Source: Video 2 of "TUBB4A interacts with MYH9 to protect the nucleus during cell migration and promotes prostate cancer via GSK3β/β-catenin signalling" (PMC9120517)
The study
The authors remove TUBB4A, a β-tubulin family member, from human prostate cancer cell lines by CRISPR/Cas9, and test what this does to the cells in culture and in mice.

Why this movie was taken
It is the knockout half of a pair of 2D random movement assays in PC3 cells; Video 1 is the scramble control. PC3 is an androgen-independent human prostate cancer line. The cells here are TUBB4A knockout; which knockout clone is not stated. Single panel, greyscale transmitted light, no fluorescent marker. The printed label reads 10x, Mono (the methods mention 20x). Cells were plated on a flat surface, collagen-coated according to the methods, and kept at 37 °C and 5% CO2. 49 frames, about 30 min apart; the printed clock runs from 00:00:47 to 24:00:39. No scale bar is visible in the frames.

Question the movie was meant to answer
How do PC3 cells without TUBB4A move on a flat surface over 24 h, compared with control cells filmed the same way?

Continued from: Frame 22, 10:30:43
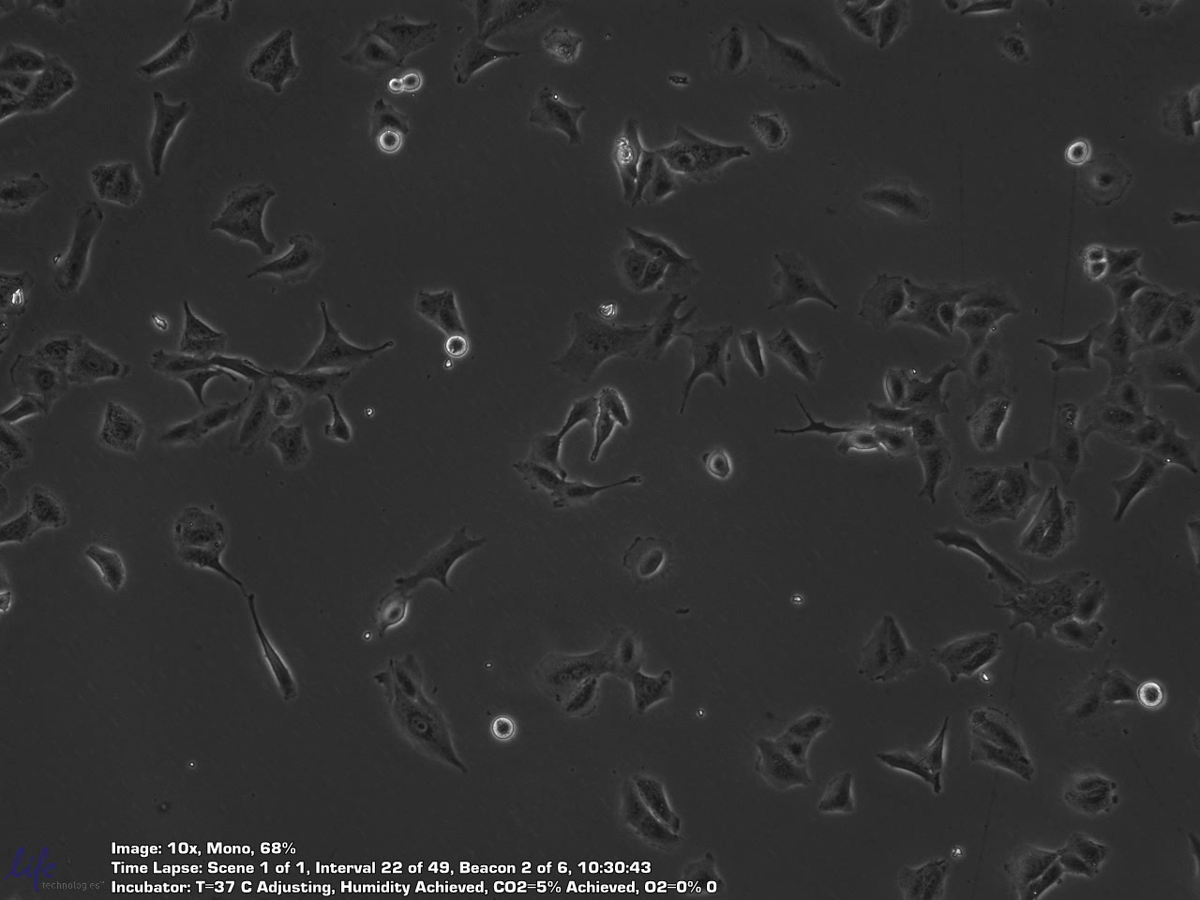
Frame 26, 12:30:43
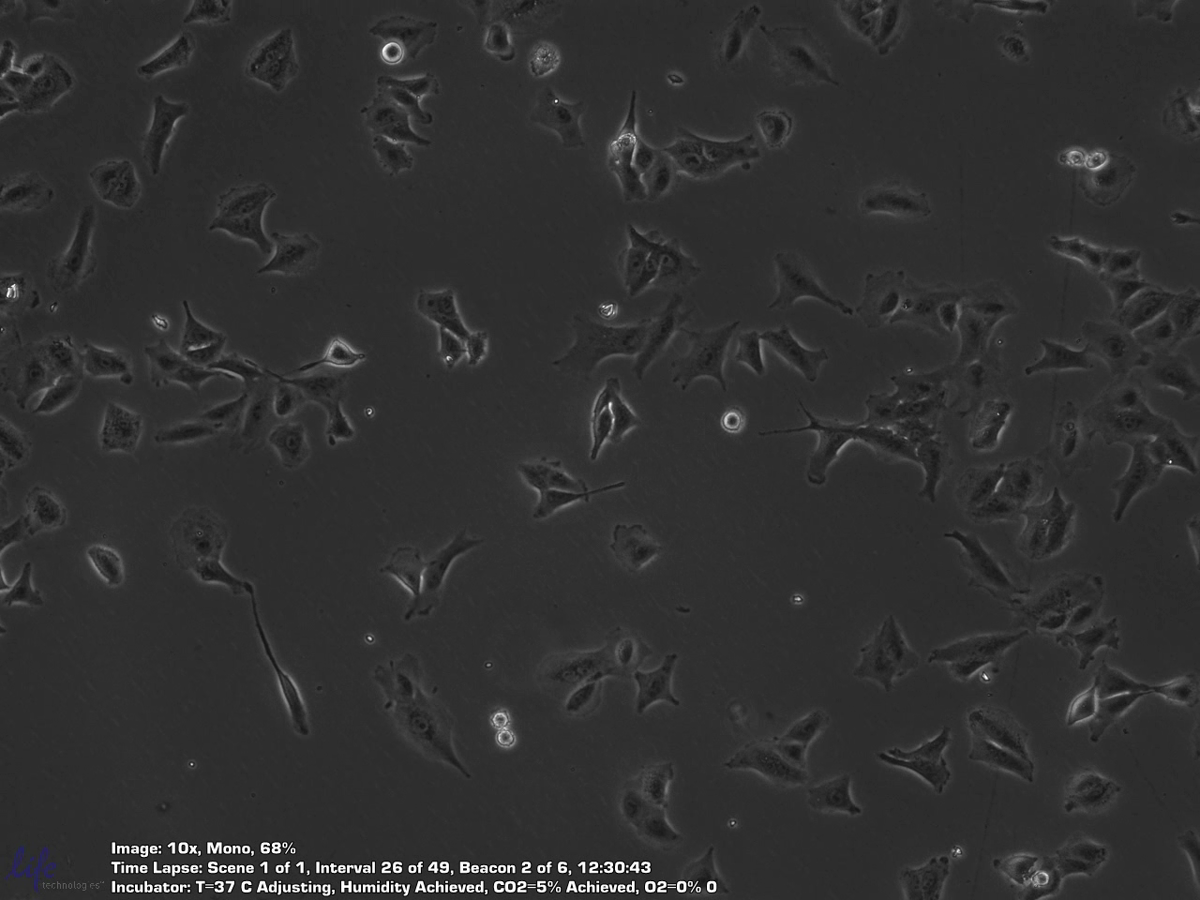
Cell-cell attachments are now giving way, and one group reorganises by genuine movement. A curved knockout cell bridged two central groups at 10:30; its lower link thinned by 11:00, and by 11:30 the cell had shortened into the upper group, leaving two compact clusters. Contractile recoil probably drew it in once contact failed. The long-tailed pair also parted: the fine strand was gone by 11:00 and a clear gap showed at 11:30, but by 12:00 the upper daughter's tip had reached the lower one's trailing tail again. The lower daughter crawled on throughout, so the long thread is mainly its own tail rather than an unbroken bridge between sisters.

Rounded cells differ in how long they wait. The left-of-centre, upper-left and lower-right spheres split by 11:00 and later flattened, whereas one in the lower left-centre and one at upper right stayed round through 12:00 and became pairs by 12:30. At least 90 minutes of delay is therefore not arrest here. A pointed left-hand cell has just contracted into a refractile body on thin fibres, probably entering mitosis.

The giant's left daughter broadens and adds a lower lobe. Its former small neighbour has drifted and become spherical again, so it had not stably respread; late mitosis or poor adhesion remains possible.

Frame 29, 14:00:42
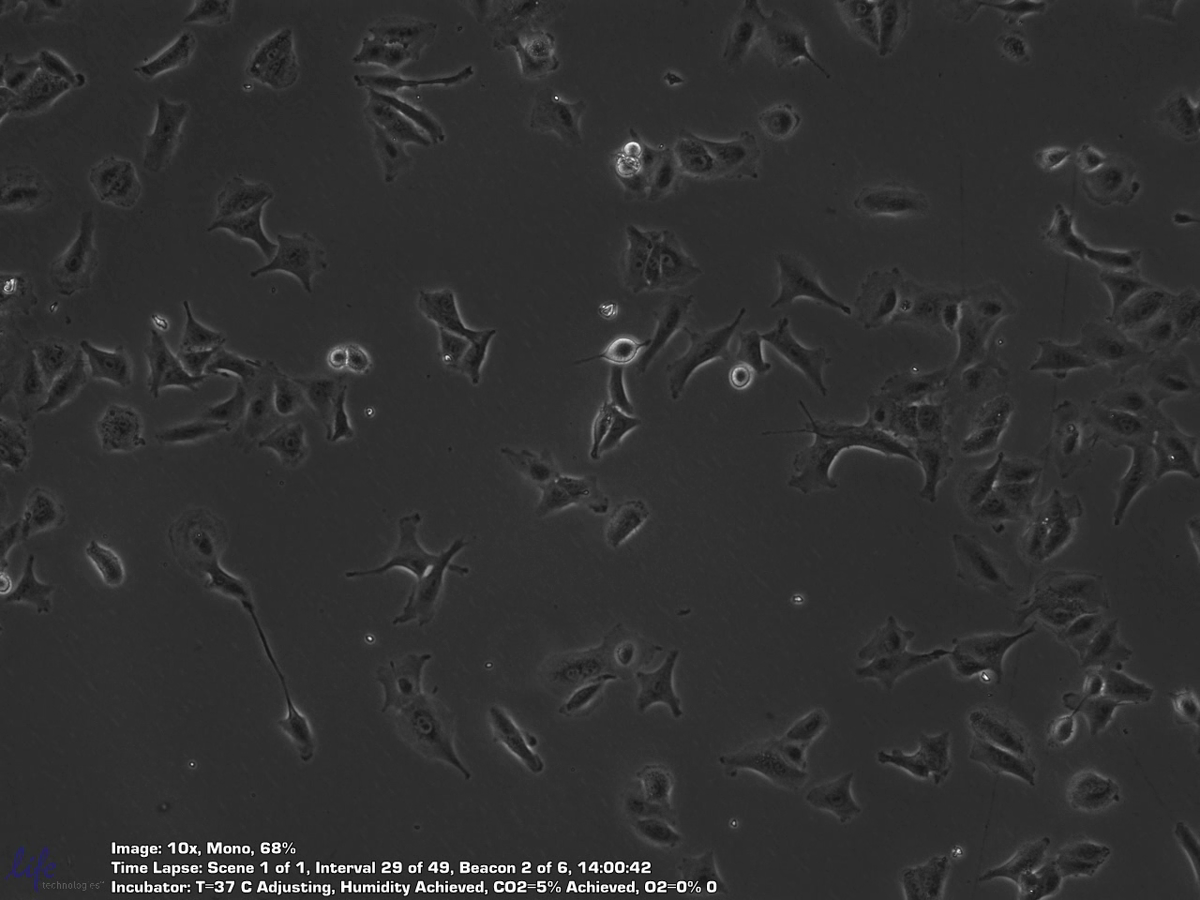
Crawling becomes easier to separate from division here, because several interphase knockout cells reposition without rounding. Near the centre, one of a touching pair withdraws its long rod-like process by 14:00 while the pair stretches out, and a broad, isolated cell beside it compacts into an oval by 13:00 and creeps toward the central cells. Such changes fit rear contraction with adhesion release. To their lower left, a cell grows three thin arms at once, so new protrusions again compete and yield little travel.

Mitosis continues. The left-hand cell on thin fibres was a sphere by 13:00 and a pair by 13:30, confirming mitotic entry. A broad cell above the centre, flat at 13:00, had narrowed to a spindle by 13:30 and was a ball on two fine fibres by 14:00, probably also entering mitosis.

The giant's former small neighbour stays round and undivided, yet it moves nearly two cell widths toward the cells above it, a small dark lobe pointing that way, and touches one by 14:00. This favours a weakly adherent cell crawling on a small front over passive drift or slow mitosis. The giant's left daughter widens its lower lobe. The long-tailed pair remains in contact.

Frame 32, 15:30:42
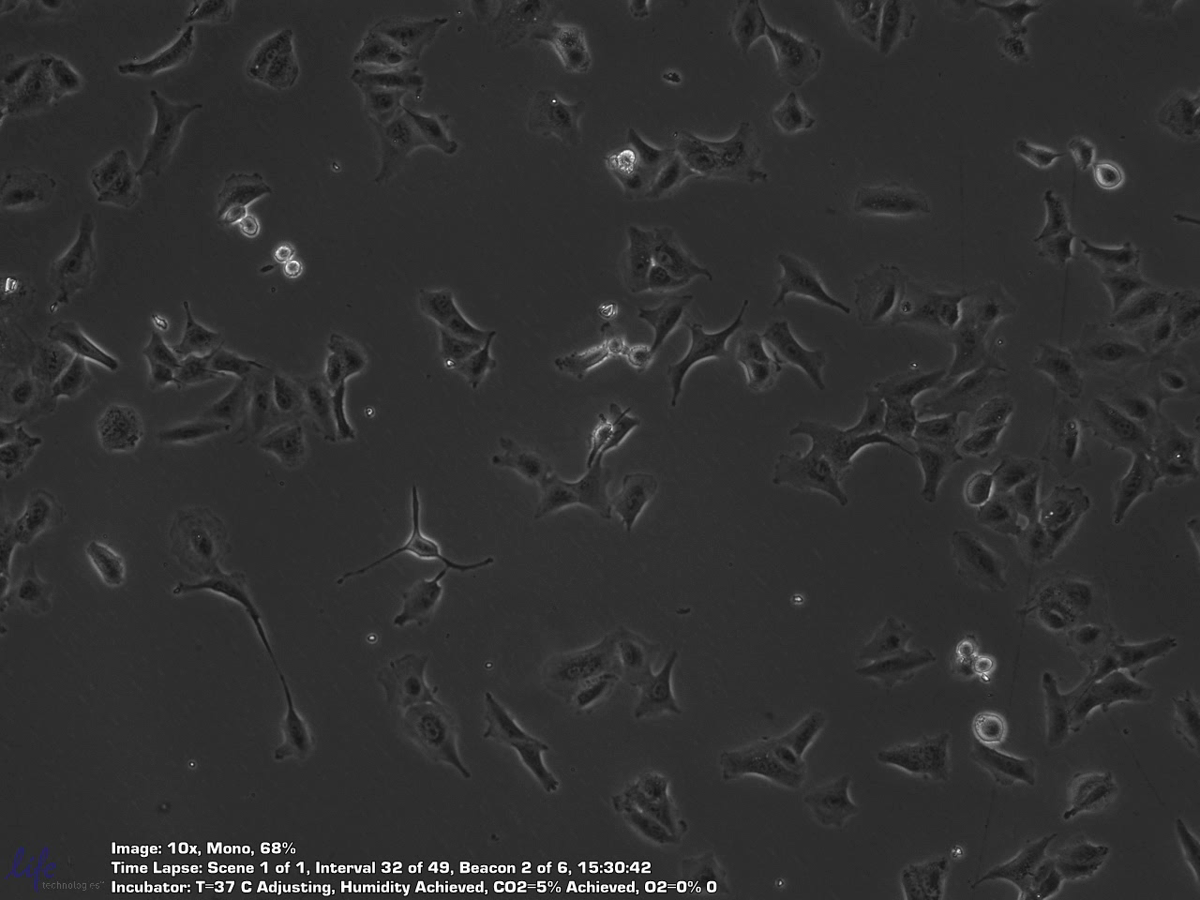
Two neighbouring knockout cells at upper left divide almost in step: both were spread at 14:30, spheres by 15:00 and pairs by 15:30. They may be sisters with similar cycle timing, but their origin is unproven. One left a small knob on the collagen, probably a retained adhesion. The ball on fine fibres above centre was mitotic, splitting by 15:00. A rod-shaped cell from the cluster below let go of its neighbours at the same moment and drew up against the dividing pair, so three bodies lie there by 15:30; one spreads along the old left fibre, though whether it is daughter or newcomer cannot be told. In the cluster it left, a spindle has become an irregular, blebbing refractile body, unlike smooth mitotic spheres and perhaps a dying cell. A polygonal lower-right cell went from spread to pair within an hour.

The three-armed cell needs a corrected reading: its body has contracted to a small bright core while the arm tips held or reached slightly outward, so tension against lasting anchors, perhaps before mitosis, fits better than competing protrusions alone.

The giant's former small neighbour has flattened against the cells above as a single cell. It stayed mostly round from 08:30 to 14:30 without a visible split, so weak adhesion fits better than mitosis. The long-tailed pair stays in contact while its upper daughter extends a process away from the thread.

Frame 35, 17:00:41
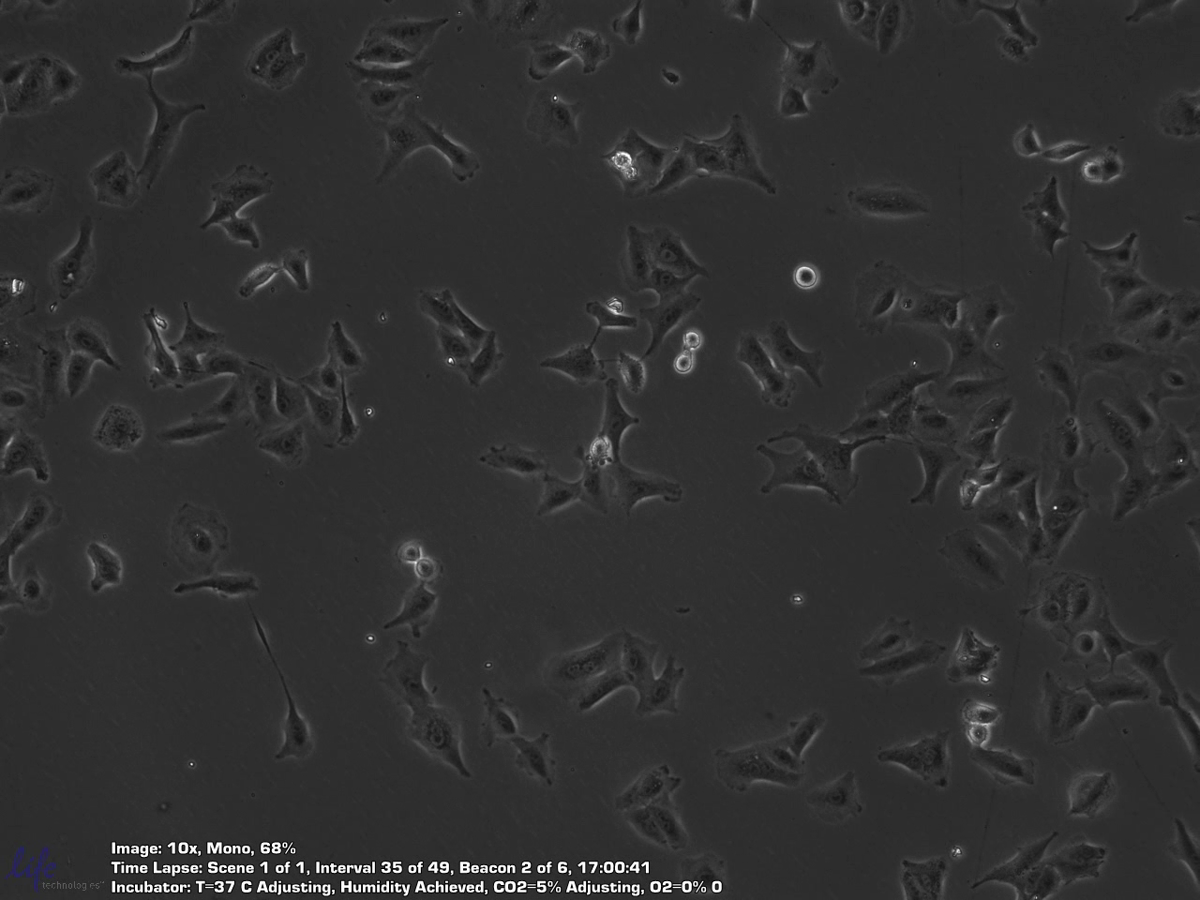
The knockout cells now resolve the three-armed puzzle: that cell was entering mitosis. Its core became a sphere by 16:00, once all three arms had gone, and was a pair by 16:30, so cortical tension apparently overcame even long-lasting anchors within half an hour. A star-shaped cell right of centre followed, round by 16:00 and in two by 17:00, while its upper-right neighbour rounded at 16:30 and remains a sphere. Three rounded cells on the right had also split by 16:30.

The upper-left knob supports the anchor idea: the nearer daughter stretched onto it by 16:00 and then spread along that axis, before both daughters separated. Near the centre, the three cells left by the recent division and its newcomer flatten while fine strands still link them. The blebbing body below them stays refractile and shows no split, which fits a dying cell.

The long-tailed cell's upper daughter has pulled back into a short spindle, leaving at most a faint link to the thread, probably a release of its rear. Just below the centre, the once-isolated broad cell has reached the central cluster and now extends a broad lobe into free space, which is protrusion without rounding and therefore more likely migratory.

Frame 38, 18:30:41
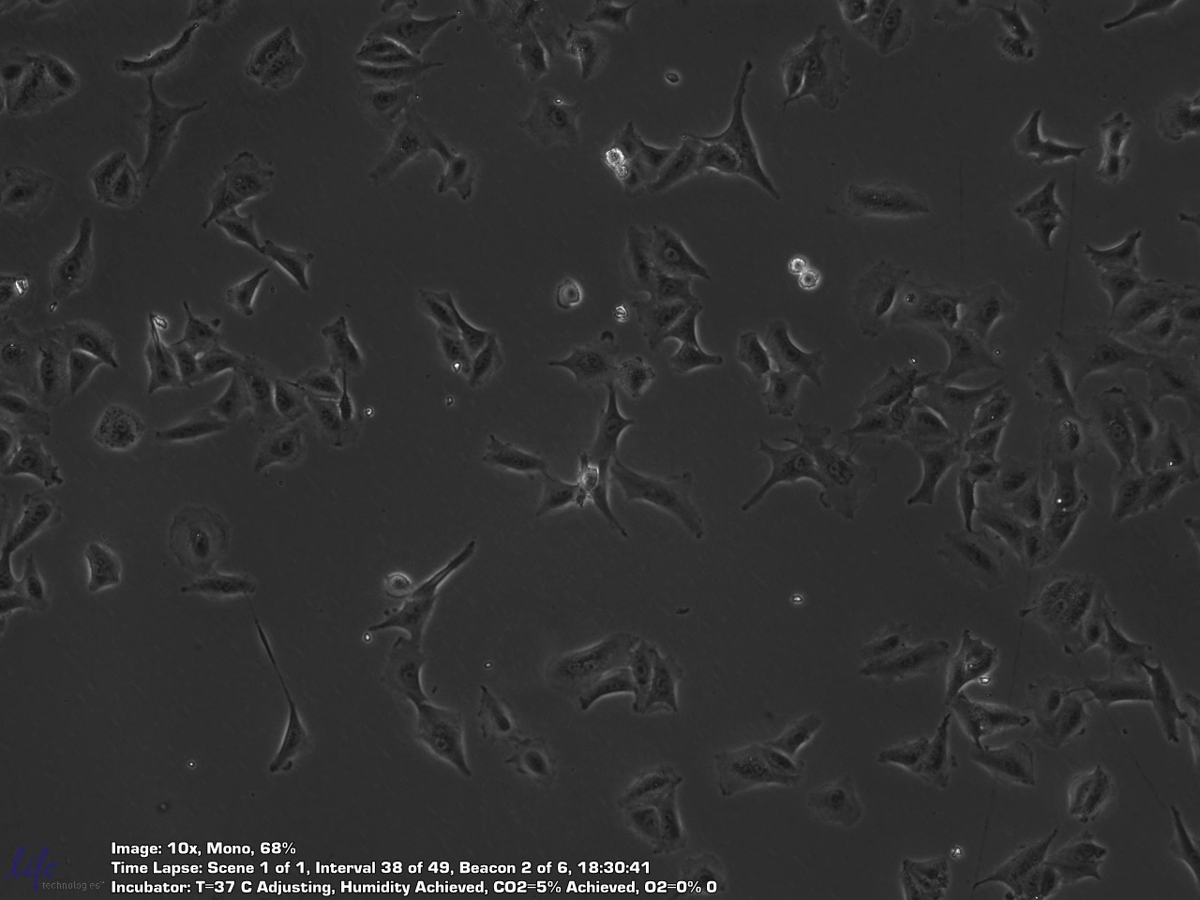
The knockout cells now show two ways of gaining position: breaking a tether and pushing out a sustained front. Near the centre, a small cell stretched away from its neighbour on a fine strand at 17:30; by 18:00 the strand was gone and the cell had become compact and rounded, displaced outward. Stored tension probably recoiled it, though it may also have lost adhesion. Left of the upper centre, a cell spreads a thin, fan-shaped front and moves its nucleus forward while a narrowing rear still joins it to a neighbour, the clearest single-front polarity so far. Just below the centre, the broad lobe has grown into a long, advancing cell body still attached to its cluster. A triangular cell near the top likewise extends one long process into open space, with its base held.

The sphere right of centre finally split by 18:30 after at least 90 minutes, so it was slow rather than arrested. The three-armed cell's daughters differ sharply: one flattened by 17:30 and became a long spindle, while its sister stays rounded, so regaining adhesion and polarity is not synchronised even between sisters. The long-tailed cell's lower daughter narrows and edges forward, its thread persisting.

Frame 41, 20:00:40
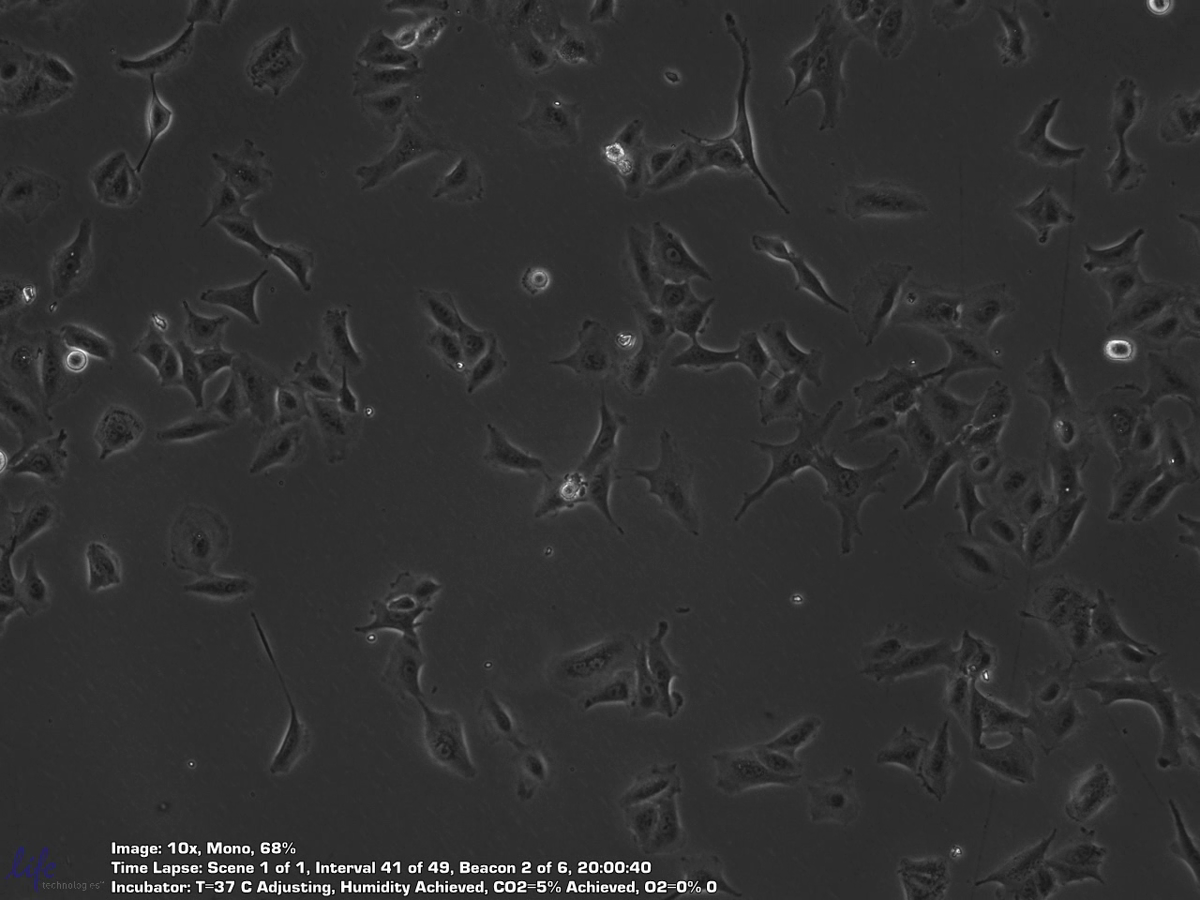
Rear release now lets two knockout cells follow their fronts. Left of the upper centre, the fan-shaped cell's rear thinned to a strand at 19:30 and had almost let go by 20:00, leaving a broad lamella ahead of its nucleus and a concave back, the classic shape of a crawling cell. Just below the centre, the cell with the broad lobe drew back its inner margin through 19:30, so open collagen lay behind its body by 20:00, though a thin rear process still points to its old cluster. Contraction and adhesion turnover probably drive both. Contacts also form: a cell at the edge of the upper central group reached its right-hand neighbours at 19:00 and then stretched into a bridge. The triangular cell near the top lengthens its process while its base narrows, yet stays anchored.

The small rounded cell near the centre keeps moving one way with a ruffled margin ahead, so slow crawling fits better than recoil or drift. The blebbing body in the central cluster looks fragmented at 19:00, strengthening the case for death. The long-tailed cell's thread no longer reaches the upper daughter by 20:00.

The three-armed cell's rounded daughter flattened by 19:00, while its spindle-shaped sister soon withdrew its long process. The sphere pair right of centre became slender, end-to-end daughters by 19:30. In an upper cluster, one cell rounded by 19:00 and divided by 19:30; at upper left, another has contracted onto two fibres, probably entering mitosis.

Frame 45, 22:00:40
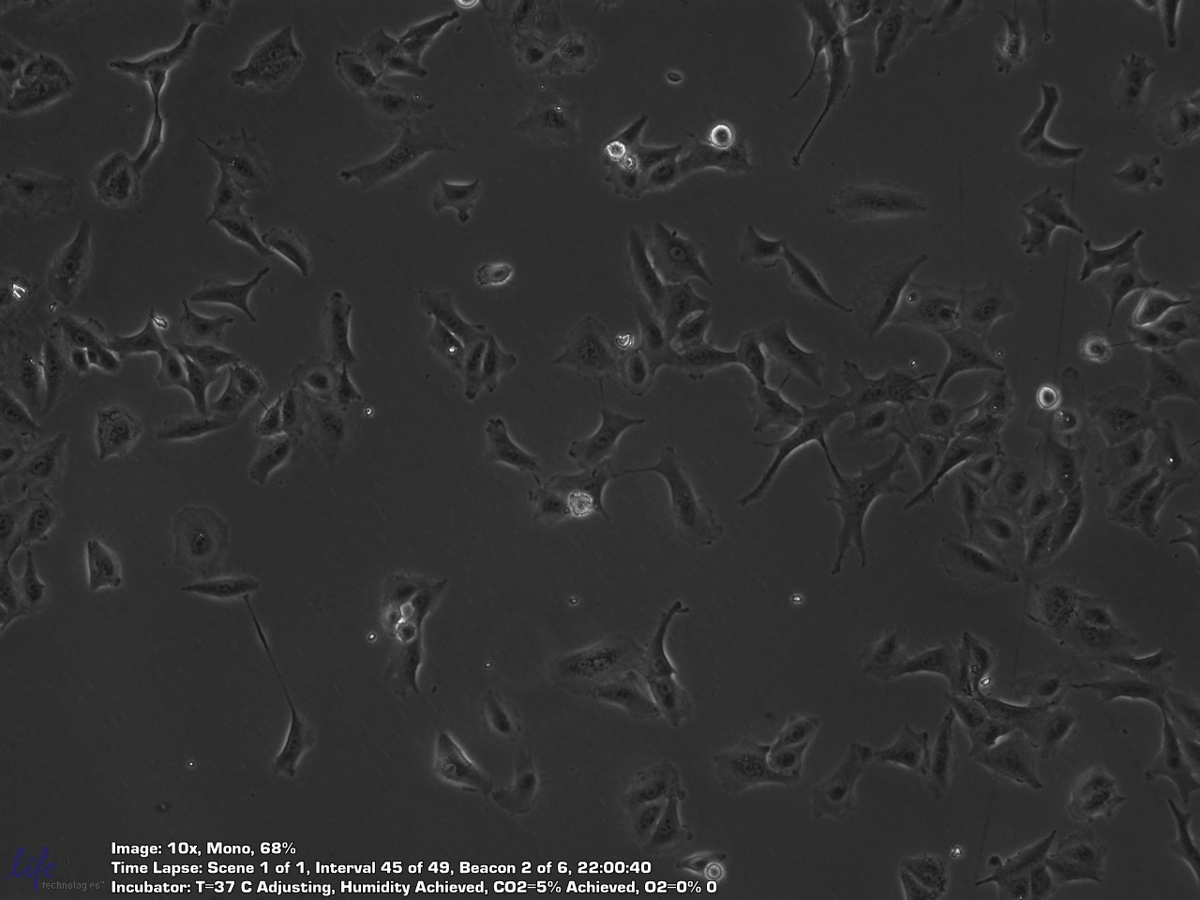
Adhesion release and re-contact now alternate in the same knockout cells. The cell with the broad lobe shifts its body farther from its old cluster, but the thin rear process stretches and still reaches back to it, so the rear never fully let go. The long-tailed pair, parted at 20:00, is in contact again by 21:30, as the lower daughter's tail meets its sister's edge. Lower down, another cell loses its link to the group above and stands alone, probably after its rear detached. The small rounded cell near the centre became angular by 21:30 while moving more than another cell width the same way, which favours crawling on weak, remodelling adhesions over passive drift. The fan-shaped cell, now free, advances behind its lamella, which breaks into separate points by 22:00.

Mitosis confirms earlier suspicions: the upper-left cell on two fibres was a sphere by 20:30, a pair by 21:00, and its slender daughters then spread along the old fibre axis. In the group left of the lower centre, an angular cell was a sphere by 21:00 and two cells by 21:30. The top cell with the very long process lost it between 21:00 and 21:30 and is now a sphere, probably entering mitosis, so that long extension yielded little travel.

